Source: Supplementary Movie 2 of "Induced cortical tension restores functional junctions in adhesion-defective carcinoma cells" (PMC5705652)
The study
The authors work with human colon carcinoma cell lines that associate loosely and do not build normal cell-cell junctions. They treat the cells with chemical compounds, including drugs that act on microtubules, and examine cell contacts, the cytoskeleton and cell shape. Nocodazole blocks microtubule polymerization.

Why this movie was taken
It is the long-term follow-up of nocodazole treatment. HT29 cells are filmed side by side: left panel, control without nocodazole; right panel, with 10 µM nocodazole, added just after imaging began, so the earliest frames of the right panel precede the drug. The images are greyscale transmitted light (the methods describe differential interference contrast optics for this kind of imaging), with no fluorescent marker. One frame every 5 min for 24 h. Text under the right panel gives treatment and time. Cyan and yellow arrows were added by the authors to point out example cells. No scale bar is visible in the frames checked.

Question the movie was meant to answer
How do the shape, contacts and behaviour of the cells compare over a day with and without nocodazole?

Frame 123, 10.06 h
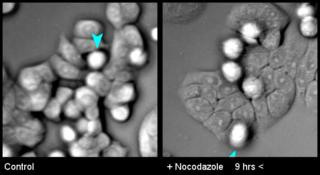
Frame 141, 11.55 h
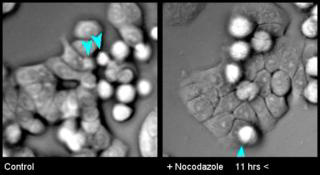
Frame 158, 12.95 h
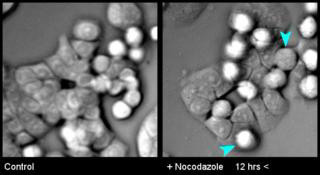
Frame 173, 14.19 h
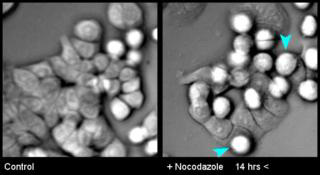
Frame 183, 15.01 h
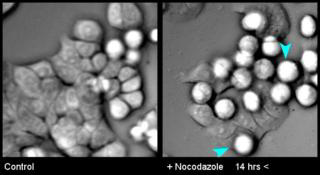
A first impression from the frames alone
A stalled cell slackens and becomes lobed, then recovers a compact bright shape as the sheet beside it tears. Seen: this cell is round by about 6 h, broad with surface folds at 10.97 h, low-contrast, lobed and notched at 11.55-12.29 h, then a compact bright oval again at 12.95 and 13.69 h in the same position. The recovery spans the interval (12.45-12.70 h) in which neighbouring contacts part and clefts open. My notes do not describe this reversal. Inference: polygonal neighbours under tension may have deformed or flattened the cell and the tear released it; alternatively it began to slip out of mitosis or furrow and then reversed. A reversible loss of mitotic rounding would mean that shape alone is a poor readout of slippage, and that tissue tension can override mitotic cortical stiffness.

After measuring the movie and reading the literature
One dimmed stalled cell re-brightens as neighbour rounds
In one of ten tracked rounded cells, a drug-stalled cell in the sheet slowly looked dimmer and creased for about two hours, then became bright and compact within about half an hour, at nearly the same moment that a neighbouring cell rounded up and a gap opened beside it.

The tests needed for a general mechanism came out against it or cannot be run. Across ten tracked rounded cells, the amount of open gap around a cell does not predict how fast it becomes bright (rho -0.22, p 0.53), and only 4 of 7 nearby neighbour roundings were followed by brightening. Height, tension and mitotic state have no marker here. What follows concerns one cell.

In nocodazole, HT29 cells form a cohesive sheet and then, one by one, round up and stall. Eight of ten tracked cells became bright within 0.8-3.3 h; one in the middle took 7.3 h and another 5.9 h. The middle cell is the one the first reader noticed.

Its change is real. Tracking shows one continuous cell. Brightness fell from 221 at frame 124 to 186 at frame 148 while a notch and folds appeared, then rose to 236 by frame 154, with a noise SD of 2.9. This is its largest brightness change. Other spheres and the background did not follow, so focus is not the cause.

Two parts of the description need correction. The cell did not broaden: its area shrank from 329 to 271 pixels and its outline stayed nearly circular. Nor did it simply recover: it became brighter, smaller and more oval than before. The smooth final look is partly clipped display; folds remain visible at frames 156-159, after the gap opened.

The gap opens as the lower-left neighbour rounds up (both breakpoints at frame 152.25), as the paper says cells do on entering mitosis. The stalled cell begins to brighten about 7 min earlier and makes its largest step as the gap doubles. I favour release of this cell from attached neighbours (about 45%). Self-tightening or a shared cause (28%) and coincidence with intrinsic fluctuation (20%) stay open. The same cell dimmed after another neighbour rounded (-14), no sheet recoil was clear, and folds occur in several other spheres. Reversed slippage is unlikely, as the cell never spread.

The source paper reports rounding and arrest; its Supplementary Fig. 1c includes a 12 h still with this cell dim and creased, but not the reversal. Figures 1 and 8 do not bear on it. Movies 1 and 3 are too short to repeat it. The nearest opened paper, PMC4696517, shows mitotic cells rounding against or escaping pillars; mitotic cells are reported to resist tissue stretch (PMC7423972). That tissue tension overrides mitotic stiffness is not shown. What remains is one example suggesting that contrast alone is a poor guide to a stalled cell's state.

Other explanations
1. The stalled cell tightens first and helps break the contact, or both follow one sheet-wide change. For: breakpoint about 7 min before the cleft. Against: the largest step coincides with the cleft; an accelerating curve makes breakpoints sensitive at 5-min sampling. About 28%.

2. Intrinsic fluctuation or folding of an arrested cell, coincident in time. For: folds or dark lines also occur in topR, right, chain3, midU and far, and the cell's fold score is ordinary (median 12.0 against 8.7-16.1); smaller rises and falls came earlier (204 at f104, 192 at f108, 203 at f112); 'far' dims from 207 to 176 and later brightens at f217-220 while neighbours shift and defocus. Against: f151-155 is by far its largest change. About 20%.

3. Aborted slippage or furrowing. Against: no respreading, area falls, circularity at least 0.90 while dimming. No nuclear marker, so not excluded. About 3%.

4. Artefact. Identity swap and focus are rejected. Saturation explains part of the final smoothness, not the f150-153 rise, where it is 0%. About 4%.

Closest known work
Nearest: PMC4696517 (opened by keyword). MDCK mitotic cells round against lateral confinement or are pushed out of it; vinblastine or nocodazole did not change rounding force. Same: confinement limits rounding and freedom restores it. Differs: micropillars, not living neighbours. Left as new: one unmarked example in a living sheet of dimming for hours and re-brightening as a neighbour rounds.

PMC7423972 (opened by keyword), review: rounding cells may pull on neighbours in a stretched epithelium; but in stretched monolayers mitotic cells stay spherical (citing Wyatt 2015), which goes against tension easily overriding mitotic rounding.

PMC12750452 (opened by keyword): vinblastine with kinase inhibitors other than Aurora B's did not noticeably deform mitotic RPE1 cells; vinblastine plus Aurora B inhibition did, far more strongly (circularity below 0.7).

PMC5505699 (abstract only): mitosis-driven entosis; not shown here.

PMC5705652 (source, opened).

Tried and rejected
- Identity swap: rejected by tracking.
- Focus or display change across the field: rejected by control spheres and background.
- Spliced or repeated frames in the window: no duplicates; large jumps only at f4, f5 and f238.
- Broadening or flattening: area falls.
- Sheet recoil: not clearly above other frames.
- Brightness steps follow new gaps in all spheres: weak, inconsistent.
- Small gap after rounding means slow brightening: rejected, rho -0.22, p 0.53, n=10. An earlier draft said that quick spheres mostly bordered open clefts; that is withdrawn.
- Neighbour rounding reliably brightens a grey sphere: 4 of 7, no matched null, and two of the four rises came soon after the sphere itself had rounded.
- 'far' as a clean replicate: neighbours move and defocus at the same time.

